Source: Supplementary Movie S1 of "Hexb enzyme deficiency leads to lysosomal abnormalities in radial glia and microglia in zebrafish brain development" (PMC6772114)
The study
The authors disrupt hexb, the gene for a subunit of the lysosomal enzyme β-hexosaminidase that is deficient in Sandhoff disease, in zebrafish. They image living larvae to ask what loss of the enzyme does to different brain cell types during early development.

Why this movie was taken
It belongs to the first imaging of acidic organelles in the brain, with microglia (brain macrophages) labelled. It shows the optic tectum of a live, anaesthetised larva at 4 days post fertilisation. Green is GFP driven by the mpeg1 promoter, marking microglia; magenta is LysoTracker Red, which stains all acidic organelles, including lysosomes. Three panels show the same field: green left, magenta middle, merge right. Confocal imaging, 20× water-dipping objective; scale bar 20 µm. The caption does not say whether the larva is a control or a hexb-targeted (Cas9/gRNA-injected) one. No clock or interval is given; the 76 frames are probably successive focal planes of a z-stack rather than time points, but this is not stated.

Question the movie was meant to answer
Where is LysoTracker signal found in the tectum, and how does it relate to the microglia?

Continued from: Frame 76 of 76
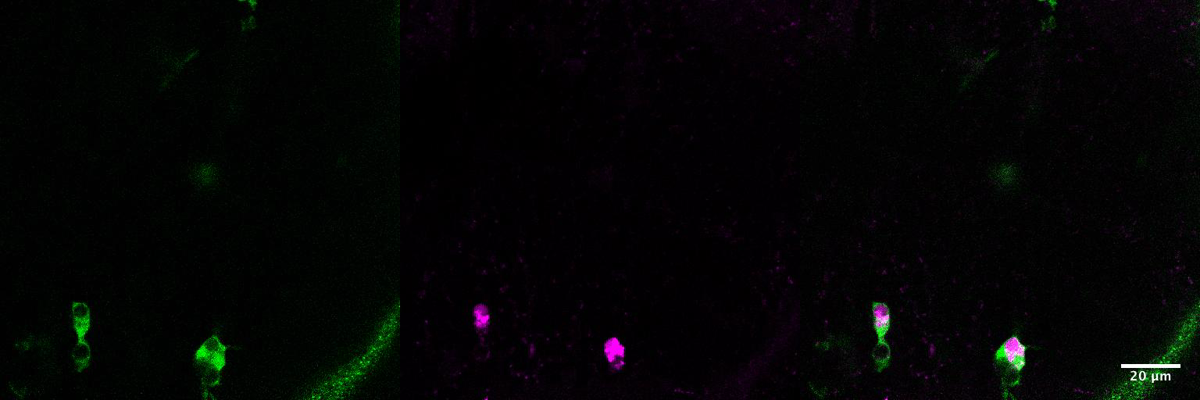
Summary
Microglia gather dying cells and debris in the tectum; their phagosomes then mature into acidic compartments, where lysosomal hydrolases digest the cargo. In this movie the microglia kept most of their large LysoTracker-positive compartments in their somata while remodelling processes and GFP-rimmed pockets. The same cells and tissue puncta persist while processes extend and retract in order, so this is a time-lapse, not a focal series. The interval is not given; the companion time-lapse runs at 2 min per frame, which would make this about 2.5 h, but that is a guess. The central microglia's early pockets collapsed without clear acidification (frames 8–17). The field jumped at frames 17–19, which was not migration. Several other pockets began LysoTracker-poor and then acidified: the neighbour's distant pocket from about frame 11 to 47, the dim lower-right cell's (24–37), the central cell's (36–52), and two in an uppermost cell (45–55 and 67–75). The neighbour's pocket was pulled to its cell's main cluster by about frame 52, without visible fusion. Several cells changed polarity, with acidic compartments following the leading process (frames 35–75). The central microglia rounded (frames 55–65) and stayed round, but no division was seen. Frame 76 probably samples an incomplete depth, so its missing cells are not evidence of death.

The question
The movie answers this partly, though the main pattern is clear. The largest, brightest LysoTracker compartments lie inside mpeg1-GFP microglia, usually clustered in the soma, sometimes in processes (frames 1, 17, 25, 55). Frame 76, with less overlap in depth, shows LysoTracker filling round spaces in the GFP cytoplasm. Much smaller puncta are scattered outside microglia in cells unlabelled here; the authors' companion z-stack, with radial glia labelled, is captioned as placing most puncta in radial glia. Not every GFP-rimmed pocket is acidic at a given moment, and one early cluster lacked a clear GFP outline. LysoTracker shows acidity, not lysosome identity or enzyme activity. Without the genotype or a matched comparison, the movie cannot show what hexb loss does.

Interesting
First, a pocket about 18 µm from the soma acidifies before retrieval (frames 11–52). Its signal rises smoothly to about eight times the tissue level while the tissue stays flat, so I am confident of the order. In other tectal recordings Lamp1-labelled lysosomes stayed in the soma and fused only after phagosomes arrived, whereas early endosomes entered the branches (PMC9674339). Proton pumping on the phagosome or endosome delivery may therefore come first. Timed imaging with a pH-sensitive cargo, Rab5 and Lamp1 reporters, with and without V-ATPase inhibition, would test it.

Second, LysoTracker-poor pockets have different fates. Some collapse (frames 8–17), one cup receives acidic material down its stalk, which then withdraws (46–52), and others acidify. The failures could be aborted cups, about 40% of attempts elsewhere (PMC9674339), or macropinosomes. I am confident the fates differ, unsure why. A membrane or PI3P reporter with labelled dying neurons would distinguish them; comparing genotypes would show whether hexb matters.

Third, the central microglia rounds to a 12–13 µm sphere with acidic bodies ringed around a LysoTracker-poor centre (frames 60–75). This could be mitosis, with daughters sharing undigested load, but my confidence is low. A histone reporter and longer imaging would separate division from retraction or early death.

